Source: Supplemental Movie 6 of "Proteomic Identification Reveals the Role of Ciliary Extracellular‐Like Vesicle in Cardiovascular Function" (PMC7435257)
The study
The authors examine the bulb on the primary cilium, which they call the ciliary extracellular-like vesicle (cELV). They isolate these vesicles, identify their proteins, and study them in cultured cells, zebrafish and mice.

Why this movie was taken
Single ciliated cells, seen from the side, were imaged for calcium and sodium together while a stimulus was added: isolated cELV, ordinary extracellular vesicles (EV), or the ionophore ionomycin (1 µM, in a cell from a different preparation). Cells express a cilium-targeted calcium reporter, 5HT6-mCherry-G-GECO1.0 (shown as GFP/mCherry ratio); sodium is shown as the 340/380 ratio, with the dye SBFI-AM. Panels: Ca2+ (left), Na+ (middle), merged (right). Colours are level scales, low at the bottom of each bar: Ca2+ black, red, yellow, green; Na+ black, blue, green, red. Captured at 19 fps; the clock is in seconds. First and last frames show different cells, so the file probably joins several clips, with the clock restarting. Their order and the moment of addition are not confirmed; cell line and scale are not given.

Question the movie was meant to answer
Do calcium or sodium levels in the cilium and cell body change after each stimulus, and if so where and when?

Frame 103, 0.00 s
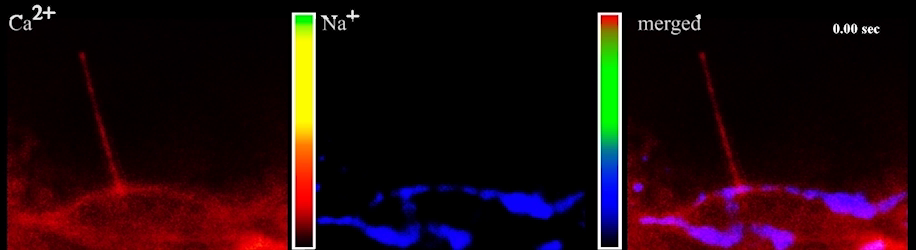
A single cell, named in the movie's opening title as the one given cELV and seen from the side, holds one primary cilium, a microtubule-supported antenna that rises straight from its domed apical surface and is continuous with the cell's membrane and cytoplasm at its base. In other work, cilia keep a calcium pool partly separate from the cell body's, and channels such as polycystin-2 admit cations. Pumps and exchangers keep cytosolic calcium near 100 nM and sodium near 10 mM, far below outside levels, so opening a channel can produce a fast signal. The experiment asks whether cilium-derived vesicles, ordinary vesicles or ionomycin disturb that balance, and whether a change starts in the cilium or the cell body.

At this moment the cell appears to be at rest, although nothing marks whether the cELV have been added yet. The G-GECO/mCherry ratio is low along the whole shaft and in the cell body, with no gradient suggesting calcium entry; the targeted sensor also reaches the cell body, so both compartments can be read. The darker oval under the dome is probably the nucleus. SBFI reports low sodium in patches along the cell's margin and below it, and none detectable in the cilium, where low sodium or too little dye would look the same. The slightly distinct ciliary tip could be a small bulb, but this frame cannot establish that.

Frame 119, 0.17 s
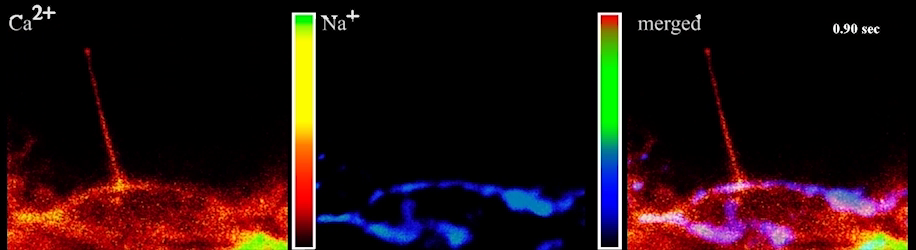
Calcium and sodium both rise within about half a second, most simply because cation pathways open in the cell's membrane. By the movie's clock, the cell stays at rest through 0.45 s. G-GECO barely lifts at 0.54 s, then climbs steeply between 0.81 and 0.90 s. The rise is large in the cytoplasm beside the presumed nucleus, in a spot at the ciliary base, and in neighbouring cytoplasm below. The shaft rises less, and no wave runs down from the tip, so these frames give no sign that the cilium leads. SBFI moves up to a middle level by 0.81 s and then roughly holds, so sodium's step comes about a tenth of a second before calcium's main climb.

Sodium could enter through non-selective cation channels, or through Na⁺/Ca²⁺ exchange as the cell expels calcium, although sodium's slight lead does not favour exchange. Stores may add calcium, but nothing here separates these sources or shows when the cELV were added. The background goes dark in one step at 0.54 s, before the main rises, so ratio processing could explain the first small lift in calcium but not the climb at 0.90 s. SBFI steps by the same amount in every patch at once, which is unusually uniform for local sodium entry.

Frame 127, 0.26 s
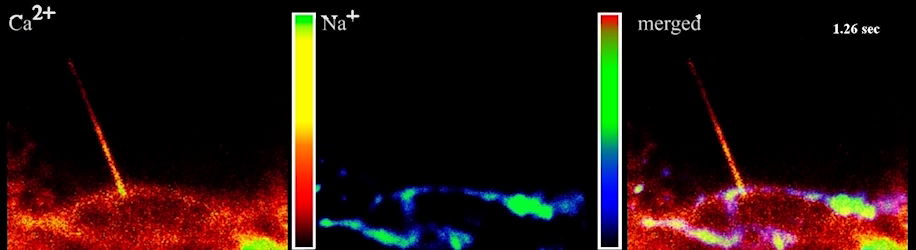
Calcium now rises in the cilium itself while the cell body's signal eases, so the two compartments part ways. By the movie's clock, the shaft stays low through 1.08 s. At 1.17 s the cilium leans over from its base, staying fairly straight, and G-GECO rises along its lower half. By 1.26 s that part outshines the dimming cytoplasm beneath it, while the tip stays low. Calcium may have spread up from the base, or entered through channels in the lower shaft; the tip does not lead. Fluid drag could tilt the cilium, but lean and signal appear together, so cause is unclear and a focus change may contribute.

Sodium's earlier plateau was only a pause: SBFI steps up at 1.08 s in several patches of the cell margin, before the ciliary calcium rise, though a jump this synchronous could partly reflect SBFI sampling or processing. Sodium later fades along the dome but stays raised near the ciliary base. The shaft shows none.

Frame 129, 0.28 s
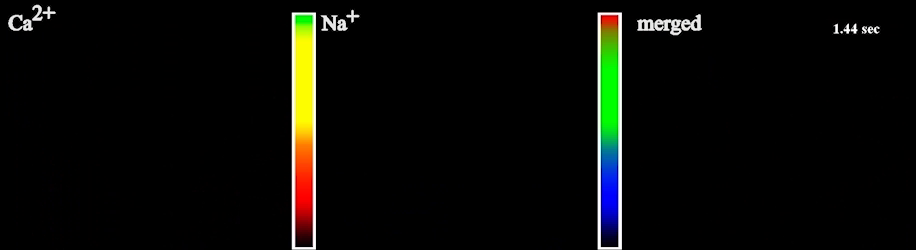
Nothing can be said about the cell's calcium or sodium here, because the signal from both sensors is lost at once. At 1.26 s calcium was raised along the lower cilium and sodium was high in patches of the cell margin. By 1.44 s the cilium, cell body and surrounding cytoplasm are all blank.

The cell is very unlikely to have cleared both ions this fast. Calcium pumps and exchangers usually need seconds to restore rest, and the Na⁺/K⁺ pump needs longer. Even a resting cell showed low G-GECO and SBFI ratios at the start, so this is not a return to baseline. Interrupted light or recording, or lost focus, is more likely.

The clock keeps running, so this need not be a new clip. The gap might mark the addition of the stimulus; if so, the earlier rises came before it and were not responses to it. The frames do not settle this.

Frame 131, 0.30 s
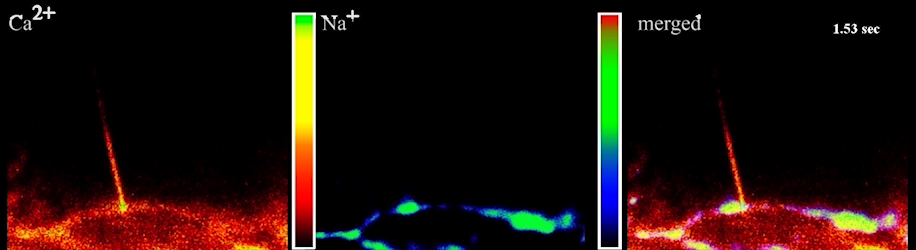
The cell comes through the gap with both ions still raised, so the blank was a break in light, recording or processing, not ion clearance. The cell now sits lower by about a seventh of the cilium's length, which carries its deepest parts out of view, so something moved during the break; adding fluid could do this, but that is a guess.

At 1.53 s the cilium has swung back close to its resting angle, about 13° against 27° at 1.17 s, yet it keeps its calcium, so the ciliary signal outlasts the lean. G-GECO is highest in a small spot at the base, intermediate along the lower shaft, and fades to nothing toward the tip. The cytoplasm is patchy and mostly lower than the basal spot, with the presumed nucleus lower still. This pattern fits calcium supplied at or near the base. In pancreatic β-cells, calcium rising in the cytosol enters only a short basal stretch of the cilium because extrusion there is strong (PMC9813980). The outer part, however, now reads darker than it did at rest, which calcium alone is unlikely to cause; it is probably out of focus, so the gradient is exaggerated and the tip cannot be judged.

SBFI stays at a middle level beside the ciliary base and in a larger patch on the cell's far shoulder, but low along the dome between them. The basal calcium and sodium lie close together, probably hinting at shared cation entry or Na⁺/Ca²⁺ exchange there. The shaft still shows no detectable sodium.

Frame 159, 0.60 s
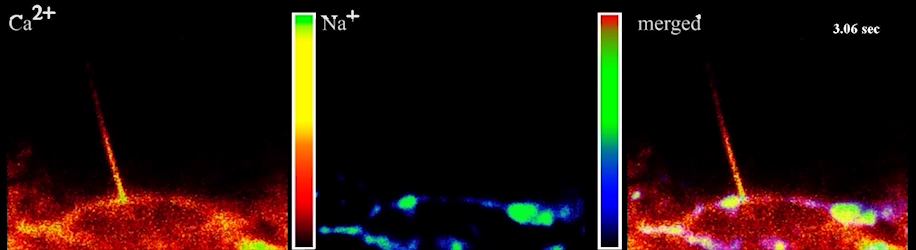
The cell holds a sustained calcium signal and adds to it slightly, rather than returning to rest. Between 1.53 and 3.06 s on the movie's clock, the raised zone at the ciliary base lengthens modestly into the lower shaft, while the tip is only starting to reappear. The base-to-tip gradient therefore outlasts the first rise. Free diffusion along so thin a tube would probably flatten it within seconds, so calcium is probably being supplied near the base and buffered or pumped out along the shaft; the outer shaft has been darker than at rest, though, so poor focus still steepens the gradient.

Cytoplasmic calcium also climbs by roughly a tenth around the presumed nucleus. A bright patch deep below the far shoulder seems to grow most, but it is the neighbouring region that was already at the top of the scale before the gap, re-entering view as the cell drifts back up, so it is not evidence of new local release.

Sodium does not follow: SBFI holds its middle level beside the ciliary base and on the far shoulder, although both patches slowly shrink. Entry and Na⁺/K⁺ pumping may be nearly balanced. The cilium stays near its resting angle with only slight sway, so renewed bending does not obviously explain the calcium increase.

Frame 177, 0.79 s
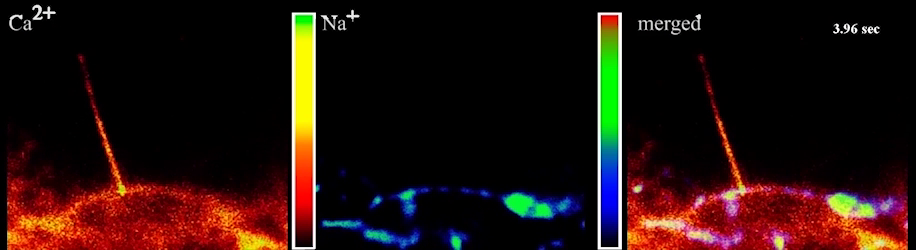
The cell keeps its calcium raised while the sodium patch beside the ciliary base shrinks. Between 3.06 and 3.96 s on the movie's clock, SBFI in that patch stays at a middle level but its extent falls by roughly 40%, while a patch just below it, almost empty before, comes up to nearly the same level; the far shoulder barely changes. Local sodium could be pumped out or spread into nearby cytoplasm. However, the cell is drifting upward, and a weak patch lay under the base before the gap, when the cell was last at this height, so the pattern may simply follow which part of the cell is in view and in focus. The basal calcium spot changes little as the sodium patch beside it shrinks, which gives my earlier hint of shared entry there no support.

In the cilium, the base-to-tip calcium gradient remains but becomes shallower: G-GECO rises along the middle of the shaft and now shows faintly out to the tip, while the shaft just above the base eases a little. Calcium may be spreading tipward from the base. Because the tip returns from below its resting signal, better focus probably explains much of this. Sodium remains undetectable in the shaft.

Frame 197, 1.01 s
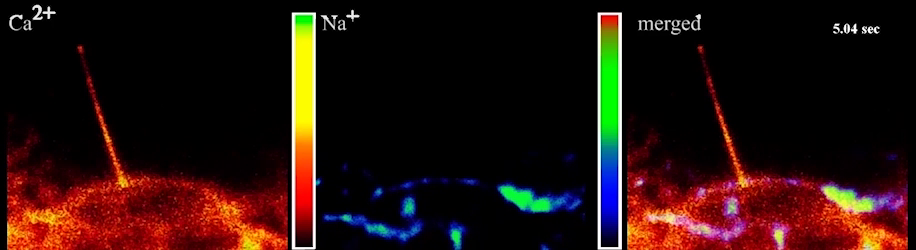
Sodium beside the ciliary base shifts inward instead of simply declining. SBFI fades in the cortical patch next to the base between 3.96 and 4.41 s on the movie's clock, while the patch just beneath it, beside the presumed nucleus, strengthens. Afterwards the deeper patch holds and the cortical remnant dims slowly. Paired loss and gain favour redistribution over export alone, my earlier alternative. Yet free sodium should spread over micrometres in well under a second, so a persistent, discrete spot suggests a bounded compartment, uneven dye, or a changed optical section as the cell drifts upward. The far shoulder stays high, though its patch changes shape.

Calcium remains raised in cytoplasm and cilium. G-GECO eases slightly in the basal spot by 5.04 s, while the tip stays faintly visible, so the base-to-tip gradient persists but is weaker at its source. Supply near the base may be slowing, or calcium may be spreading away. The shaft still shows no detectable sodium.

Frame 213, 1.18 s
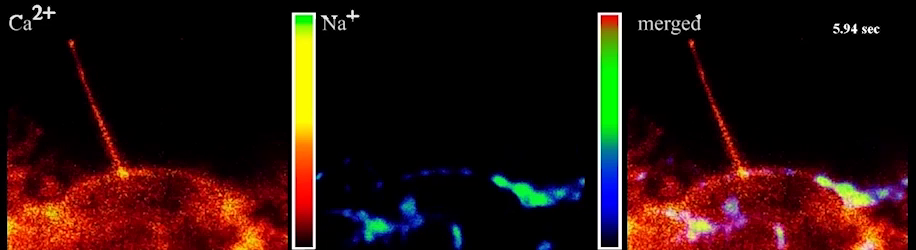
The cell still holds its calcium without a new surge, while the cilium loses much of its share. Between 5.04 and 5.94 s on the movie's clock, G-GECO along the lower and middle shaft falls by about 40%, beginning within the first 0.3 s, while the basal spot eases only slightly. The tip remains faintly visible, so the shaft gradient is shallower. The shaft stays low when the cilium is back at its usual angle around 5.6 s, so leaning out of focus does not explain the fall; calcium is probably being pumped out or buffered in the shaft faster than the base resupplies it. In pancreatic β-cells, cilia do extrude calcium faster than the cell body, partly by a sodium-dependent route (PMC9813980). Calcium stays high in the cytoplasm flanking the presumed nucleus, so the cell body has not begun a clear recovery.

Sodium is uneven rather than uniformly rising. SBFI climbs in a deep patch on the ciliary side, mostly after 5.67 s, as its outer extension fades. The far-shoulder patch keeps its level and area but stretches into a thinner band along the cell's edge. Such local changes fit shifting compartments or optical section better than cell-wide sodium entry. The shaft still shows no detectable sodium.

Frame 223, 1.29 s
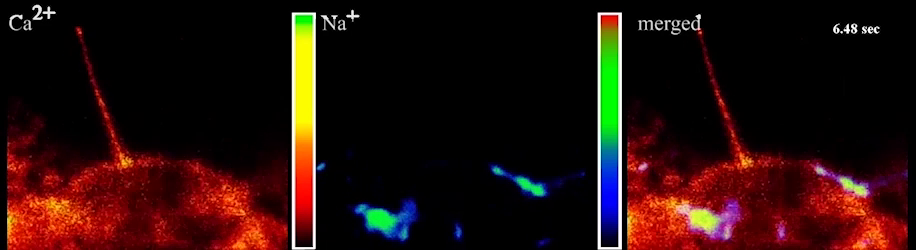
The cilium sways on its base without any calcium gain, while the far side of the cell begins to lose calcium. By the movie's clock, the shaft swings more upright between 5.94 and 6.12 s, then leans partly back by 6.48 s. G-GECO along it keeps falling to a low level and the basal spot eases but persists, so this small movement, probably fluid drag, does not measurably open calcium entry. That weakens bending as the explanation for the earlier ciliary rise, though that tilt was larger. Calcium in the far-shoulder cytoplasm drops by about a quarter in half a second, while the ciliary flank stays high in its brightest part. Clearance by pumps or stores may be starting on the far side, but the cell is also drifting upward faster, so a changed view could contribute.

Sodium keeps shifting in opposite directions. SBFI strengthens and spreads in the deep ciliary-side patch, while the far-shoulder patch loses more than half its area and the faint beads along the dome disappear. One side gains as the other loses, arguing against a uniform sodium influx. Local entry and extrusion could contribute, but with the whole cell moving, a changing optical section remains likely. The shaft still shows no detectable sodium.

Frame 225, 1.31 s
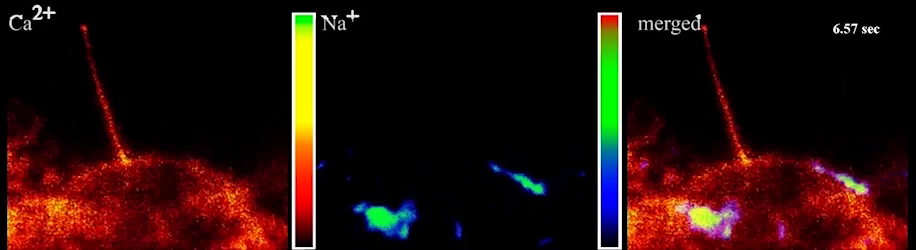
The cell's calcium is almost unchanged over the 0.09 s between 6.48 and 6.57 s on the movie's clock, while its far sodium patch goes on shrinking. G-GECO keeps its basal spot and a low level along the shaft as the cilium swings slightly back toward upright, so this small sway again brings no measurable calcium entry. Far-shoulder calcium eases a little further, in line with the preceding half second; the ciliary flank does not change.

SBFI keeps its middle level in both the deep ciliary-side patch and the far-shoulder patch, but the far patch loses about a fifth of its area in this single step and the faint strand beyond it dims. Its level hardly falls as its area contracts, which looks more like a structure leaving the optical section, or a display threshold, than sodium being cleared. Free sodium would probably spread several micrometres in this time, so such sharp-edged patches again suggest bounded compartments or uneven dye rather than freely mixing cytosolic sodium. The shaft still shows none detectable.

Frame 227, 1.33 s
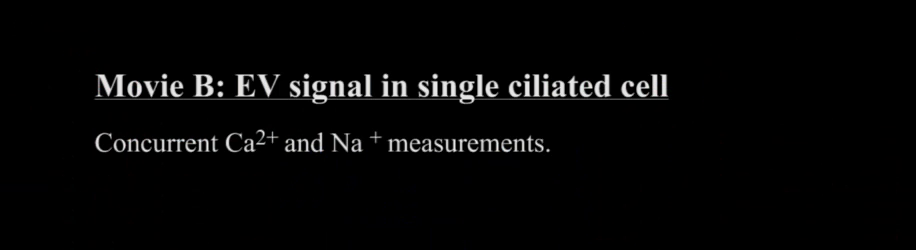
The first cell's recording ends here with its calcium still partly raised, so a full recovery is never seen. At 6.57 s on the movie's clock, G-GECO was still up in the basal spot and in the cytoplasm on the ciliary side, although the shaft and far shoulder had been falling, and SBFI still marked its separate patches. The title card now introduces "Movie B", a ciliated cell given ordinary EV. The loss of signal is therefore an edit, not ion clearance.

The first cell was titled as the cELV cell. Its clip shows calcium that rose in the cell body before the cilium and stayed up for over five seconds, but the moment of addition remains unknown, so cELV cannot be shown to be the cause.

EV provide the key comparison. A similar response would point to general vesicle contact or the disturbance of adding fluid; a weaker or differently placed one would favour something specific to cELV cargo or membrane.

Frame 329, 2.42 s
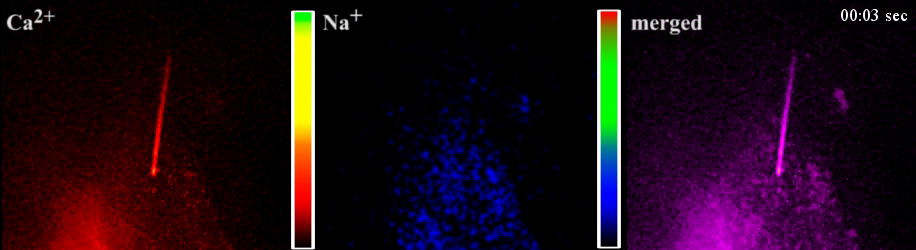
A second ciliated cell, the one given ordinary EV, appears near rest in sodium, with a low-to-intermediate calcium signal in its cilium. G-GECO is brightest at the ciliary base and fades toward the tip along an almost straight shaft, while the cell body carries a low, diffuse signal, strongest deep to one side of the base. The clock has restarted near zero, but nothing shows whether EV have been added, so this cannot yet be called a response.

SBFI reports only low, scattered speckles across the dome-shaped body, probably near-resting sodium read from weak dye signal, and none detectable in the shaft.

If this is baseline, a base-to-tip gradient can exist without an acute stimulus, perhaps from shaft tilt or uneven sensor signal. That weakens my earlier case that the first cell's gradient required continuing calcium supply at its base.

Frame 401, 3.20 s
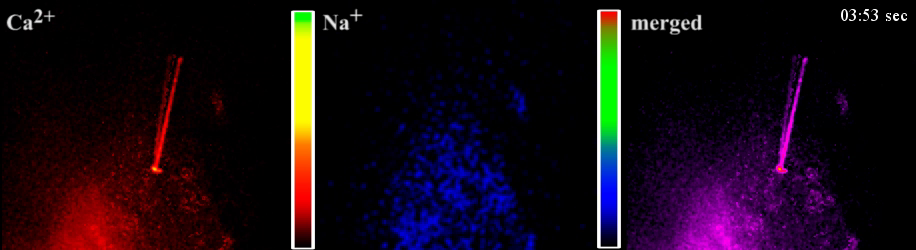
The EV-clip cell shows no clear cell-wide calcium or sodium surge over about 3.9 s, only a small change at its ciliary base. The clock counts seconds and sixtieths, which matches the 19 fps capture, so this clip began at 0.05 s. By 0.68 s the cilium leans over and its basal spot looks broader but not stronger. G-GECO there was already intermediate at the start; from about 1.8 s it covers a somewhat larger area and reads roughly a tenth to a fifth higher, and it stays so through 3.88 s. Calcium may enter or collect locally at the base. However, a fainter second shaft now fans out from the same base, probably because the cilium moved between the G-GECO and mCherry exposures, so ratios there are uncertain.

The deep cytoplasm brightens slightly at 0.68 s, then returns close to its starting level. SBFI speckles become somewhat denser by 3.88 s but stay low; some of the SBFI images recur unchanged at different clock times, so this rise cannot be timed. The cELV cell surged within its first second, but with EV addition untimed, this contrast cannot yet show vesicle specificity.

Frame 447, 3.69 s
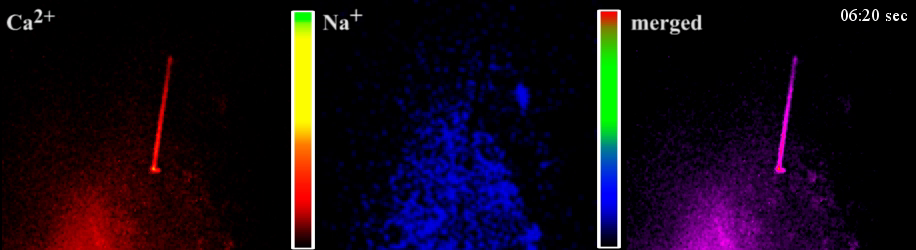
The EV-clip cell still mounts no calcium surge; its small basal signal dips near the end. Between 3.88 and 4.73 s on the clock, read as seconds and sixtieths, the cilium swings slightly upright and its double outline closes into one shaft, supporting my reading that the second shaft came from movement between exposures. G-GECO in the basal spot then holds through 5.8 s. By 5.90 s the spot, the shaft and the cytoplasm beside the base have all dimmed together within a single 0.1 s step, and by 6.33 s the spot and shaft have partly recovered. Calcium pumping would not do this; so abrupt and shared a drop more likely reflects focus or ratio processing.

SBFI gives no usable time course here. Its speckle flips between a denser and a sparser pattern in successive 0.1 s steps from about 4.6 to 5.0 s, each time returning to the same image, and then stays denser from 5.05 s with later images also recurring. Sodium cannot rise and fall so exactly, so the denser speckle may include slight sodium entry but cannot be dated or trusted. It also spreads past the ciliary base, alongside the shaft, suggesting background or out-of-focus signal contributes. The lower shaft appears as a faint gap in it, so ciliary sodium remains undetected.

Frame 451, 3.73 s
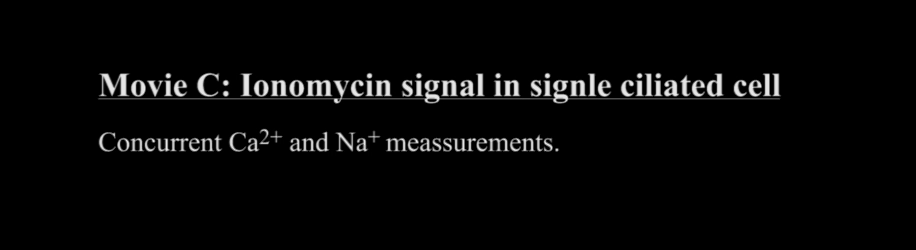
The EV-clip cell reaches the end of its recording without a calcium surge. At 6.4 s on its clock, G-GECO is low along the shaft, with a small basal spot and a diffuse deep cytoplasmic signal, and SBFI is low. The title card now introduces "Movie C", so the loss of signal is an edit. Unlike the cELV cell, this one never showed a large, sustained rise, which fits a weaker effect of EV. One cell per stimulus and an unknown addition time keep that tentative.

Ionomycin tests whether the sensor can report a large calcium rise. It carries calcium across membranes without needing channels or receptors, and in other cells also empties internal stores. The cilium's high surface-to-volume ratio could let it fill quickly. Ionomycin carries little sodium, so any SBFI rise would probably be secondary, through Na⁺/Ca²⁺ exchange or calcium-activated cation channels. This cell's different preparation limits direct comparison of amplitudes.

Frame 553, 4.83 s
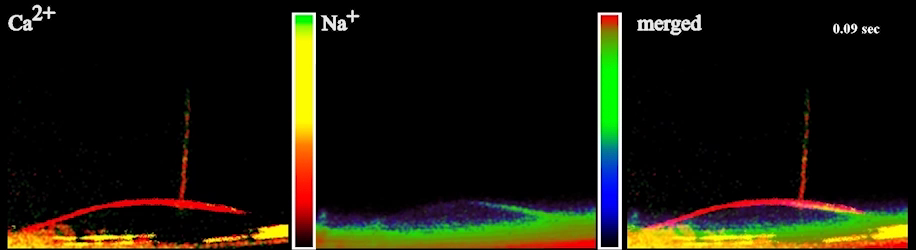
A third cell, the one given ionomycin, starts its clip with low-to-intermediate calcium in its cilium and along its apical edge, so there is no sign yet of the ionophore flooding it. At 0.09 s on the restarted clock, G-GECO outlines a thin apical rim and a straight, upright shaft; isolated higher-ratio pixels toward the tip are probably noise from sparse sensor. The dark interior may hold little membrane-targeted sensor rather than little calcium.

SBFI is low in most of the dome, intermediate along one flank and high in a layer beneath the cell, with none detectable in the shaft. G-GECO is also high in parts of that layer. Underlying or neighbouring cells, or out-of-focus background, could explain this better than an ion response. With addition untimed, this is only a provisional baseline; a true ionomycin response should now raise calcium in both rim and cilium.

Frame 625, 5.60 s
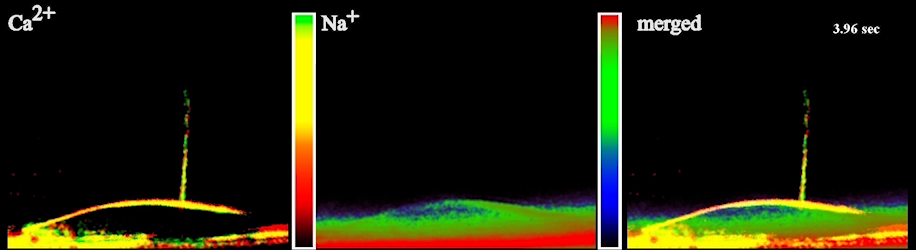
The third cell's calcium now rises in the cilium and then along the apical rim, as expected if ionomycin is carrying calcium across membranes. By its clock, G-GECO barely changes through 0.72 s. By 1.35 s it is higher in patches of the middle and upper shaft, and by 1.89 s the upper shaft is mostly high and the lower shaft partly so, while most of the rim has hardly moved. The rim then climbs strongly by 2.43 s, and the lower shaft, after dipping back, by about 2.9 s. Both stay raised through 3.96 s. The cilium's lead of at least half a second fits a thin tube filling fast through its high surface-to-volume ratio, though its pixels are sparse and noisy. Frames between images about half a second apart are blends of the two, so shorter delays cannot be read. The shaft stays upright, so bending is not needed.

SBFI rises over the same period, across the dome from about 0.8 s to a plateau near 2.5 s, leaving a lower centre, probably the nucleus. It starts in the same half-second step as the ciliary calcium but before the rim's. That weakens my suggestion that sodium would follow a large calcium rise in the cell body through exchange. Early cation entry is possible, but the layer below also changes and the dome's outline shifts, so focus or fluid disturbance may contribute. Ciliary sodium remains undetected.

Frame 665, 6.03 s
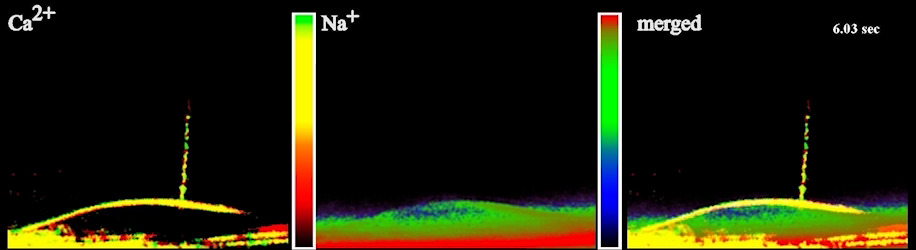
The ionomycin cell keeps its calcium raised and adds to it slightly, as expected if the ionophore goes on leaking calcium inward faster than pumps remove it. Between 3.96 and 6.03 s on its clock, G-GECO along the apical rim becomes more uniformly intermediate-to-high as lower-ratio edges fill in, and a small raised spot appears at the ciliary base from about 5 s. The shaft stays raised but broken into high and low pixels that flicker, especially toward the tip, so neither further filling nor clearance can be read there. Unlike a channel, ionomycin does not inactivate, which probably helps sustain the rise.

Sodium makes no lasting change. SBFI dims and blurs across the dome around 4.6–4.95 s, then recovers by 5.40 s with its lower centre intact; a brief loss of focus explains this better than sodium leaving and returning. The earlier sodium rise has therefore levelled off while calcium still creeps upward. Ciliary sodium remains undetected.

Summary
A primary cilium shares membrane and cytoplasm with its cell, so calcium can enter either compartment and spread, while pumps and exchangers restore low calcium and sodium. In the first cell, titled as given cELV, sodium stepped up by 0.81 s on its clock and calcium climbed in the cell body and ciliary base by 0.90 s. Calcium followed in the lower cilium at 1.17–1.26 s, as the cilium tilted, and stayed after it swung back. Over a blank at 1.44 s the cell shifted, then drifted back. Calcium stayed raised, but the shaft fell by about 40% after 5.04 s and the far shoulder eased after 5.9 s, to the end at 6.57 s. The EV cell showed only a slightly stronger ciliary base from about 1.8 s, with a brief shared dip at 5.90 s; its sodium speckle stayed low, and its sodium images recur, so they give no time course. In the ionomycin cell, calcium rose in the upper shaft by 1.35–1.89 s, the apical rim by 2.43 s and the lower shaft by 2.9 s, and stayed up to 6.03 s, as expected if the ionophore outpaces the pumps. Sodium rose across the dome from about 0.8 to 2.5 s.

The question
Partly. In the cELV cell, calcium rose first in the cell body and ciliary base, then in the lower shaft (clock 0.54–1.26 s), and remained raised in the cell body (3.06 and 5.94 s frames). Sodium rose in patches of the cell body. The EV cell had no comparable surge (through 6.4 s). Ionomycin was followed by raised calcium in the cilium, then the rim, and raised sodium in the dome (6.03 s frame). No cilium showed clear sodium, but weak dye signal could hide it. Addition times are unknown, there is one cell per stimulus, and the ionomycin preparation differs, so cause and vesicle specificity remain unproven.

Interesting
1. In the cELV cell, calcium rose in the cell body before the cilium, then stayed highest at the ciliary base and faded along the shaft. This resembles β-cells, where cytosolic calcium enters only the ciliary base because extrusion there is strong (PMC9813980). However, the tip fell below its resting signal after the gap, so focus exaggerates the gradient. Confidence is low to moderate. Test: remove external calcium or sodium, empty stores or block polycystin-2, alongside a calcium-insensitive cilium sensor.

2. Sodium formed sharp patches that changed as the cell moved: a patch under the ciliary base vanished when the cell dropped and returned as it drifted back. They could be dye-loaded compartments passing through the optical section. Confidence that the patches shift is high; that they are real sodium pools, low. Test: confocal stacks with organelle markers and SBFI calibration using gramicidin.

3. In the ionomycin cell, the cilium's calcium led the rim's by at least half a second, and sodium began in the same half-second step as the cilium. Fast filling of a thin cilium is the simplest reading; early cation entry, focus change or fluid disturbance could explain the sodium. Confidence is low to moderate for the order. Test: unblended high-speed images, vehicle addition, sodium-free medium and Na⁺/Ca²⁺-exchange block, with addition time marked.

